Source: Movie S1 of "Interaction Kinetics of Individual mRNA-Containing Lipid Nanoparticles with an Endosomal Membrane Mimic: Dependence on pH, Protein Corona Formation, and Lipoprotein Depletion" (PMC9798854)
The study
The authors flow LNPs containing the ionizable lipid MC3 over a negatively charged supported lipid bilayer (POPC with 6 mol % POPS) on the glass floor of a microfluidic channel, and image single LNPs by TIRF microscopy under different pH and serum conditions. There are no cells.

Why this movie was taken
It is a control. LNPs were first kept at pH 4.6, then exposed to the bilayer at about neutral pH (given as pH 7). Single greyscale panel, presumably the Cy5 channel: Cy5 labels about 20% of the mRNA cargo (LNPs about 80 nm across), and TIRF lights only a thin layer near the glass, so LNPs at or near the bilayer can appear as bright spots. The bilayer itself carries a different dye (NBD). The general protocol is 6 frames per minute, 500 ms exposure, 100× objective, field about 6,711 µm²; whether all this applies to this file is not stated. No clock or scale bar is visible in the frames supplied.

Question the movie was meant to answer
How do LNPs pretreated at pH 4.6 behave at the bilayer at about neutral pH, and how does the number of spots change over time, if at all?

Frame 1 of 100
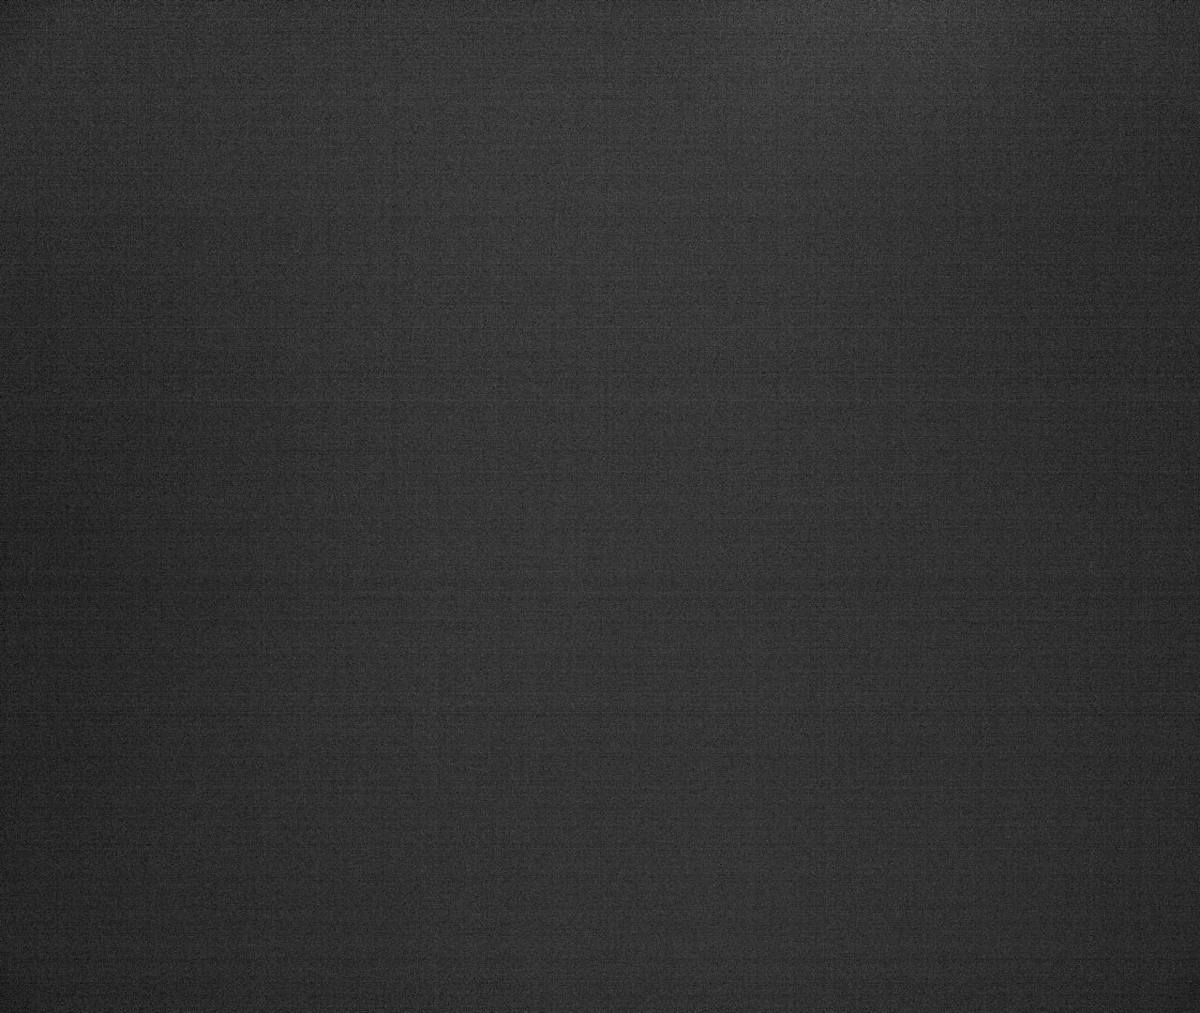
The system is a stripped-down endosome: a supported POPC bilayer, made negatively charged by POPS, faces LNPs that carry mRNA behind a lipid shell rich in the ionizable lipid MC3. In cells, LNPs are taken up by endocytosis, and as the endosome acidifies, MC3 picks up protons. The now cationic lipid can pair with anionic membrane lipids, favouring fusion and mRNA escape. MC3 in LNPs has an apparent pKa of about 6.4, so at pH 4.6 nearly all accessible MC3 should be charged, whereas near pH 7 most should be neutral again. This control therefore asks whether attraction to the bilayer follows the charge of the moment, or whether acid leaves a lasting change, such as rearranged surface lipids or particles merged with one another, that persists after neutralization.

At the start, the bilayer holds no LNPs that I can resolve: the field and close-up show only an uneven, noisy background, with no distinct Cy5-mRNA spots. The LNPs may not have reached the surface yet, or may be there without binding; one frame cannot separate these. Nor can it show that the bilayer is intact, since its NBD dye is presumably not detected in this channel.

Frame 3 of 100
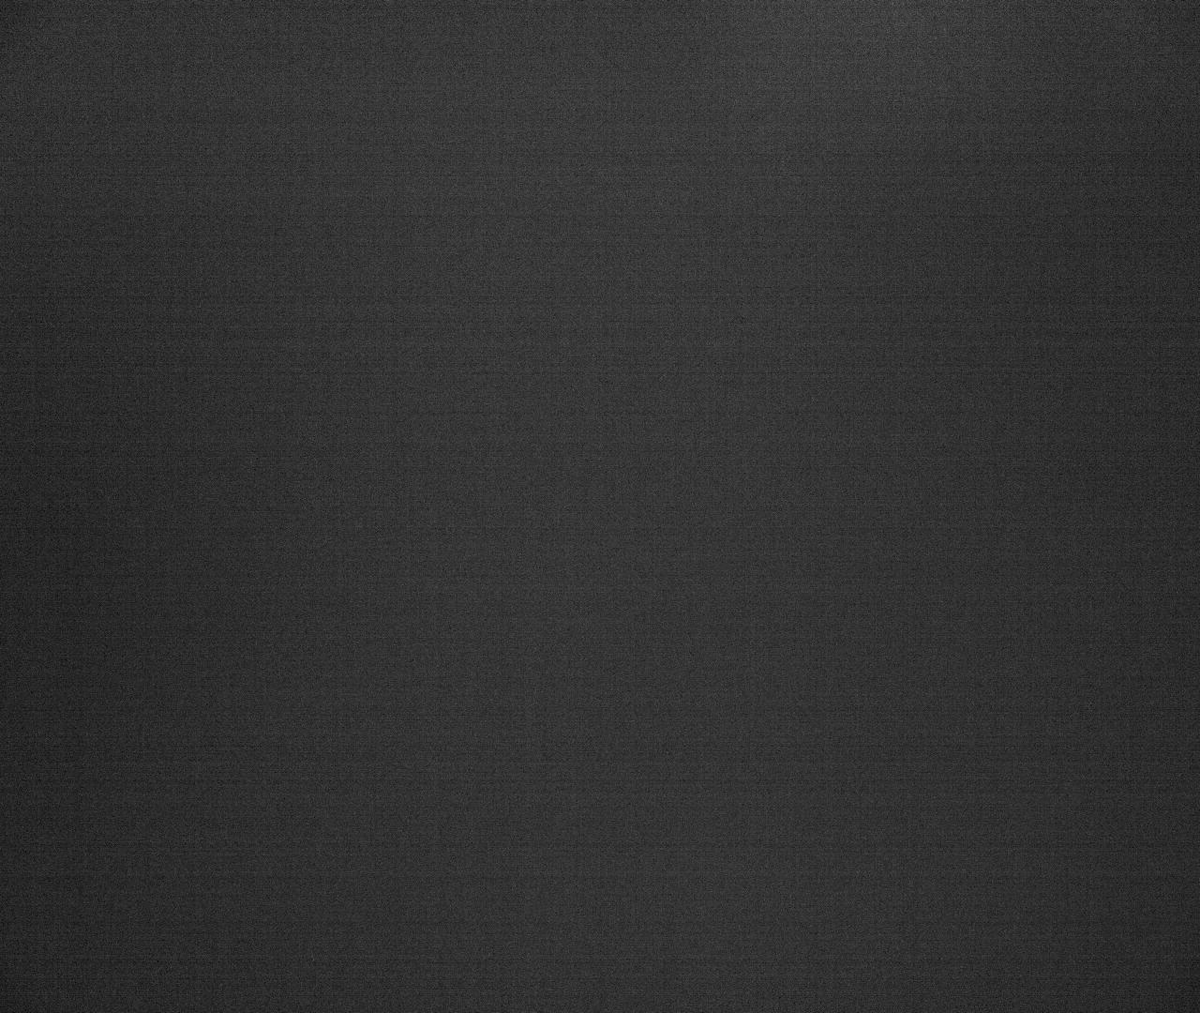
The bilayer still captures no LNP that I can resolve: no Cy5-mRNA spot appears in any of the three frames, and the slight drift in background brightness is broad and featureless, so I would not read it as cargo arriving.

This absence speaks to lasting attachment, not to brief encounters. A free 80 nm particle in water should diffuse at roughly 5 µm² per second and cross the thin TIRF layer in milliseconds. If the 500 ms exposure applies here, such a visitor would smear into the background, while an LNP held on the bilayer should show as a spot. So no detectable LNP has stayed bound so far, as expected if MC3 has lost most of its charge near pH 7. But at six frames per minute only about 20 seconds have passed, and LNPs may not yet have reached the surface.

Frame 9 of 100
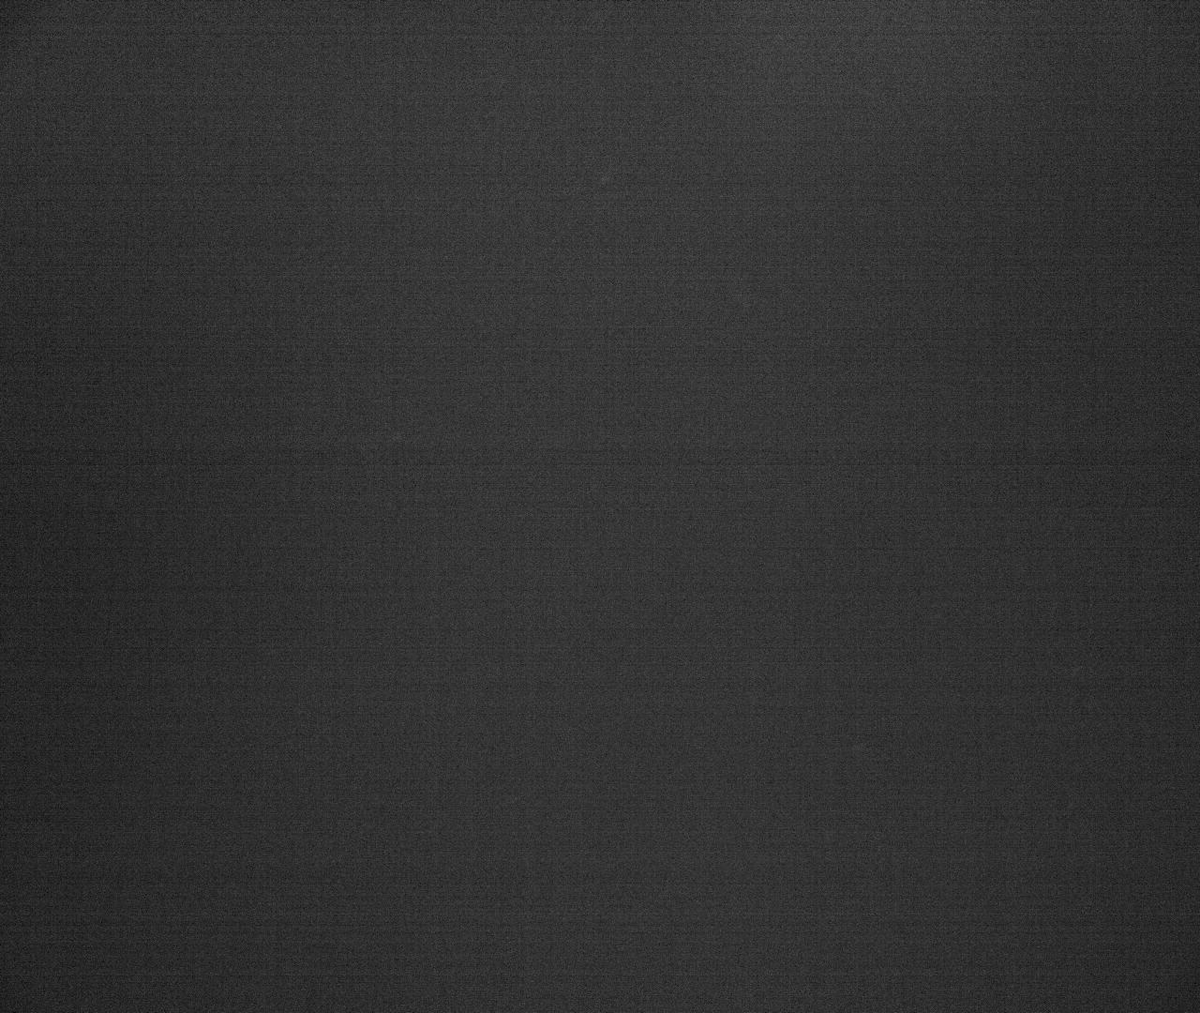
The bilayer still captures no LNP for long, although particles may now be reaching it. Single faint points resembling Cy5-mRNA appear at frame 5 and, near the upper edge, at frame 7, each absent from its place one frame before and after, and a few even weaker smudges in the current frame have no counterpart at the same places just before. If these points are LNPs, each must have lingered for much of the exposure to stand out, yet stayed less than about 20 seconds at six frames per minute.

Such short stays would suit particles whose MC3 is mostly neutral again and whose PEG-lipid coat, usual on LNPs, probably keeps the membranes apart, leaving too little attraction to POPS to hold them. Bleaching could also end a signal, and points this weak could be camera noise. So arrival is only hinted at, and nothing yet accumulates to suggest that acid pretreatment left the LNPs lastingly sticky.

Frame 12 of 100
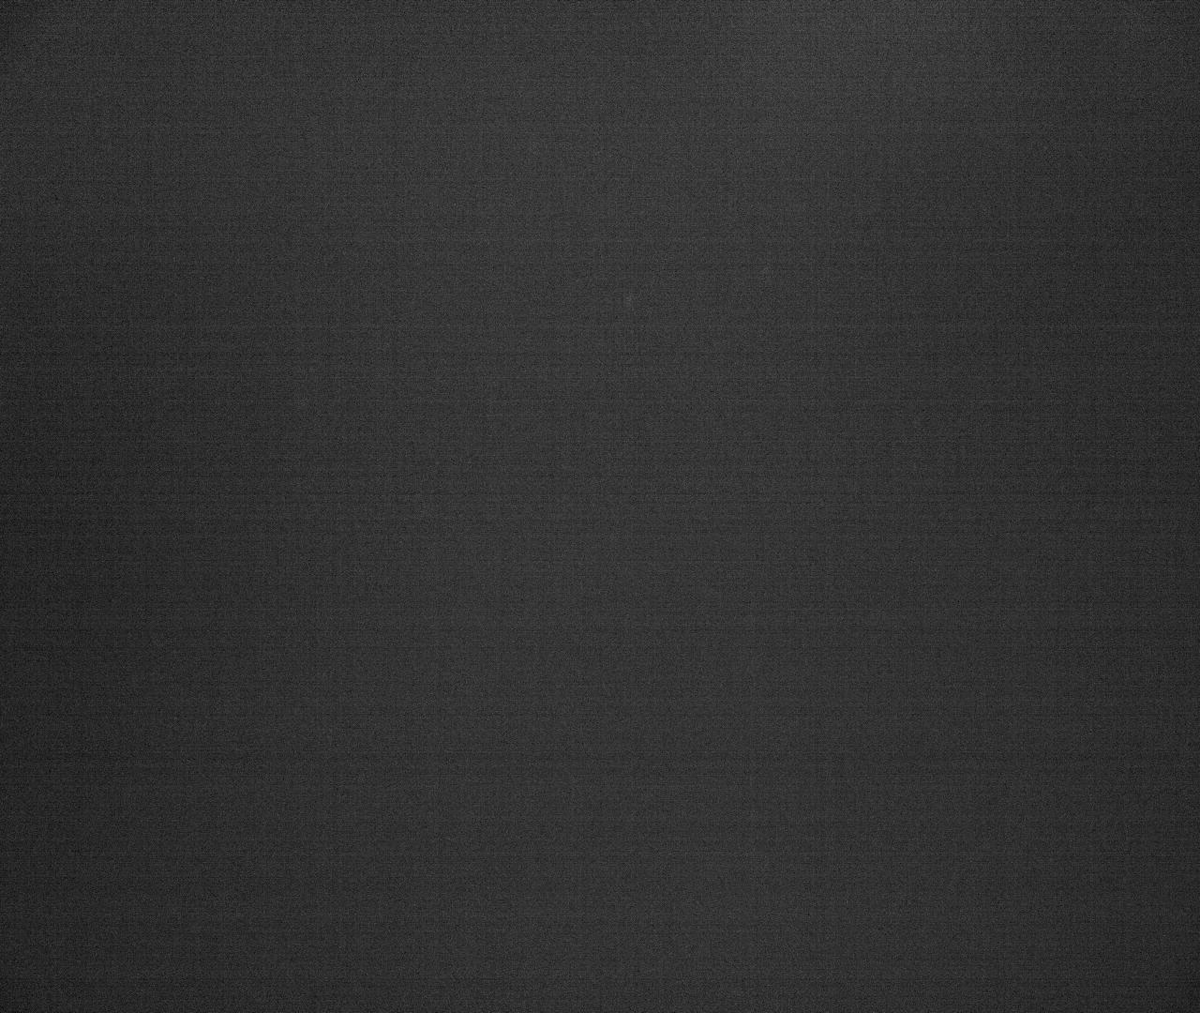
The bilayer still retains no LNP, but repeated faint signals make brief visits by particles somewhat more plausible. A weak point or smudge resembling Cy5-mRNA appears at a new place in each frame, and none stays in place into the next; the clearest now is a small blur near the middle of the field. Signals this close to the noise do not prove arrival, and they are too far apart in time to tell whether one particle is wandering or different ones are touching down.

If they are LNPs, detachment is the simplest reading: with little charge on MC3, thermal motion could easily outcompete its attraction to POPS. Fusion and mRNA release could also erase a spot, but would normally follow firm docking, which I do not see. Bleaching is less likely to remove every spot so quickly, though not excluded. Bound LNPs are not building up, so a lasting acid effect on binding remains unsupported so far.

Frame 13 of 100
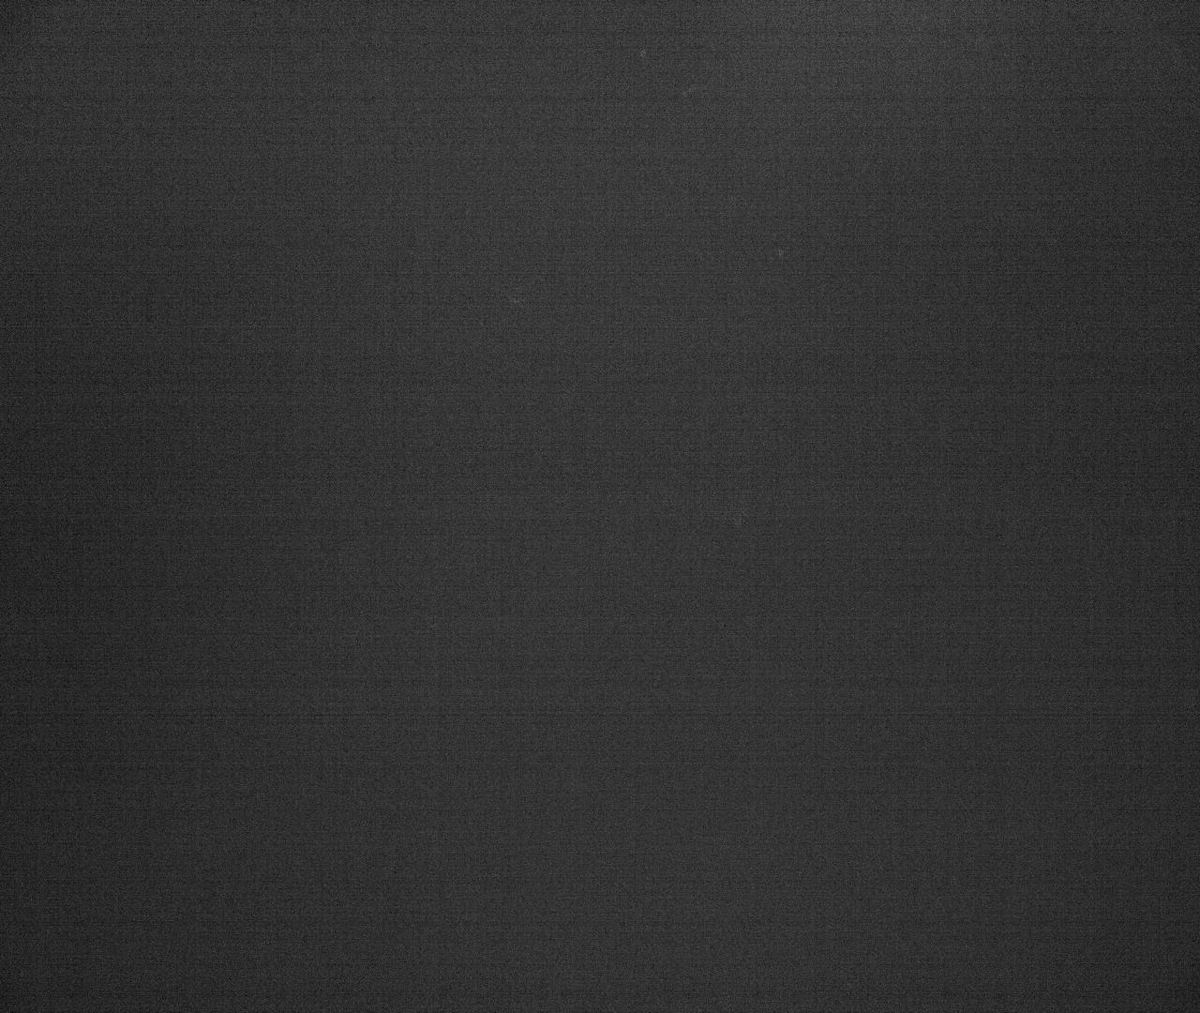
Several LNPs now appear to be near the bilayer at once, which makes real arrival more convincing than the lone signals before. About five faint Cy5-mRNA-like smudges are scattered through the central and upper field, while the blur seen in frame 12 is gone from its place. Signals this far apart in one exposure cannot all be one wandering particle, so if they are LNPs, different ones are touching down.

A few look slightly drawn out rather than point-like, as expected if the particles slide or hop along the bilayer during the exposure instead of docking firmly. That would suit weak attraction between mostly neutral MC3 and POPS, perhaps with flow nudging the particles along, though shapes this faint could also be noise. More particles reaching the surface would explain the rise without any change in stickiness. Whether any of these stays put in later frames is the real test of a lasting acid effect.

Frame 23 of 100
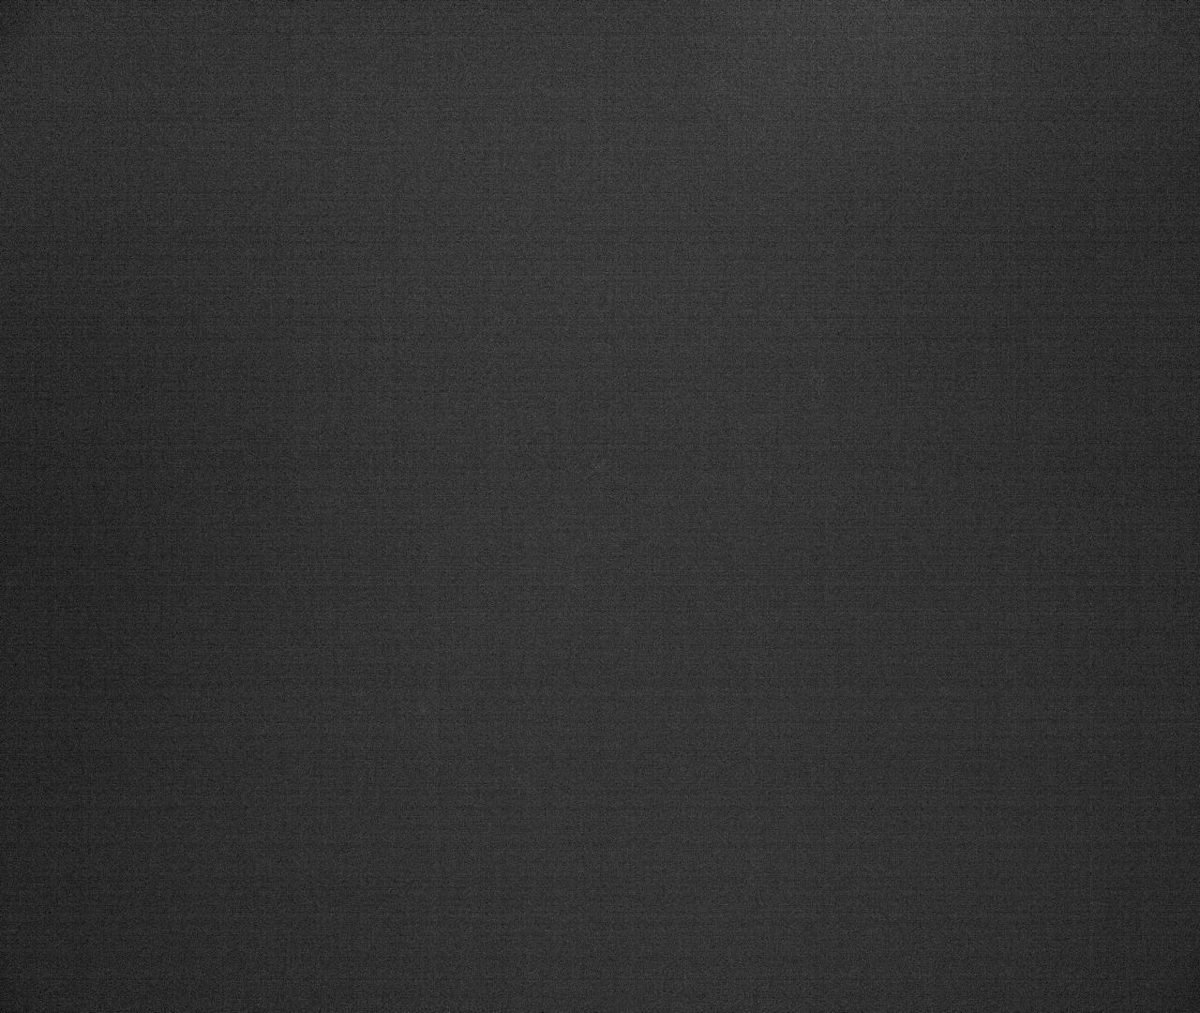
The LNPs fail the test set at frame 13: none of those five or so Cy5-mRNA-like smudges remains at its place by frame 15, so if they were particles, they left within about 20 seconds at the general protocol's rate. Isolated signals keep turning up elsewhere, such as one point at frame 16, two smudges at frame 18 and barely visible ones now, but none persists. The rise at frame 13 was therefore probably a chance cluster of visits, not the start of accumulation.

The number of spots on a surface reflects how often particles arrive and how long they stay. A scarce supply could keep arrivals rare, but particles that docked firmly would still add up over these roughly 100 seconds. Short stays fit largely neutral MC3 having little pull on POPS, as if the acid-induced charge has reversed. Particles merged in acid might carry more mRNA and shine brighter; I see none, though they could stay beyond the TIRF layer.

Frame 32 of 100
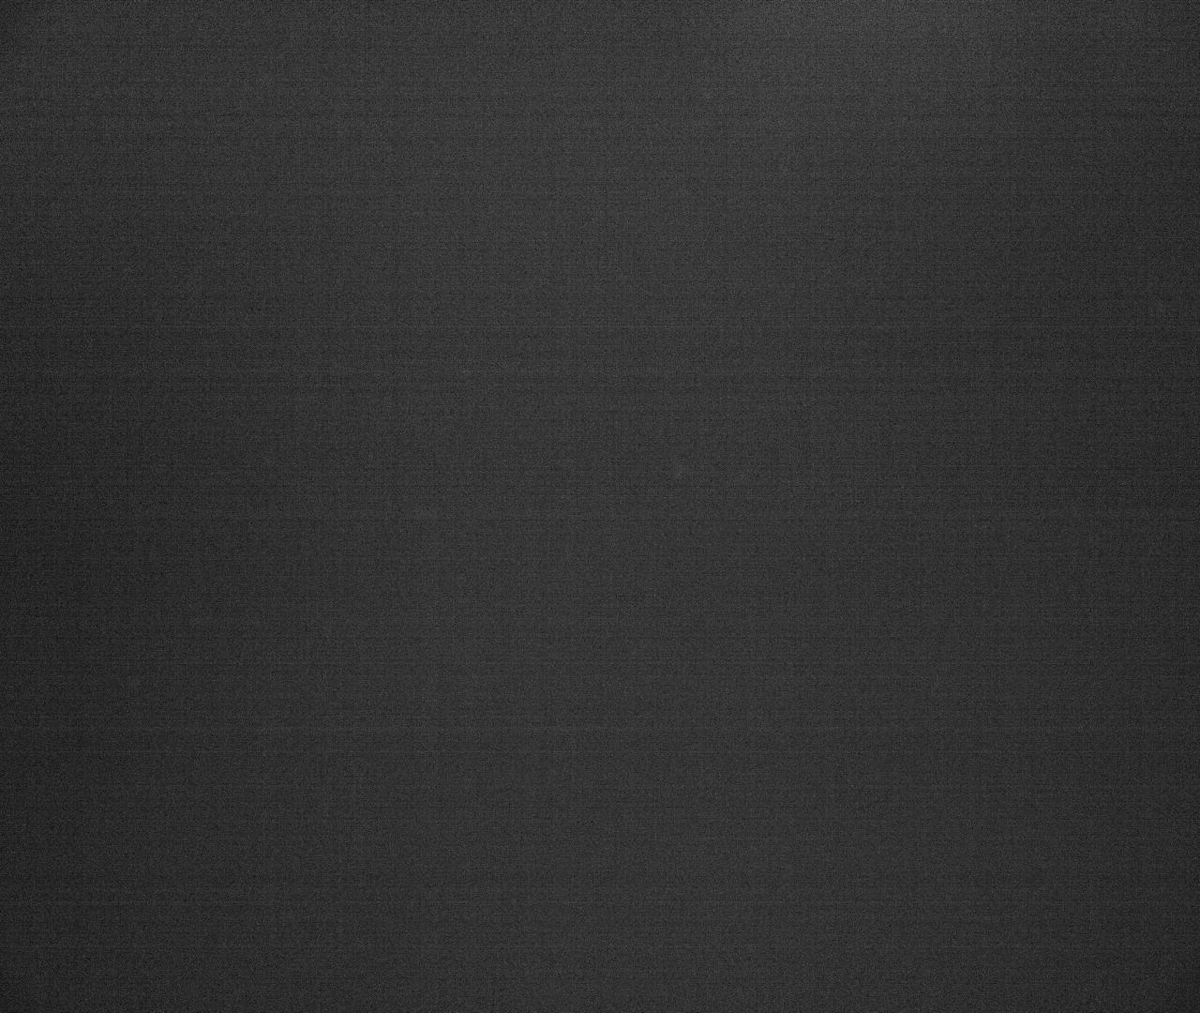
The bilayer still accumulates no LNPs; about five minutes in, at the general protocol's rate, the system looks like a steady state of rare, brief contacts at most. The clearest Cy5-mRNA-like smudge of this stretch, near the upper edge at frame 24, is slightly drawn out and gone by frame 25. Fainter ones follow, one in the upper field at frame 31 and another near the middle now, but the first is gone by the next frame, and the second has no counterpart there in frame 31.

Some weak attraction would not be surprising. With an apparent pKa near 6.4 (PMC9264317), roughly a fifth of accessible MC3 would still be protonated at pH 7, perhaps enough for an LNP to pause at POPS but not to stay. Proton exchange itself is fast, so any lasting acid effect would have to lie in slower lipid rearrangement or particle merging, and neither shows itself as stable binding. The movie alone cannot show how many LNPs reach the surface, so scarce supply remains an alternative.

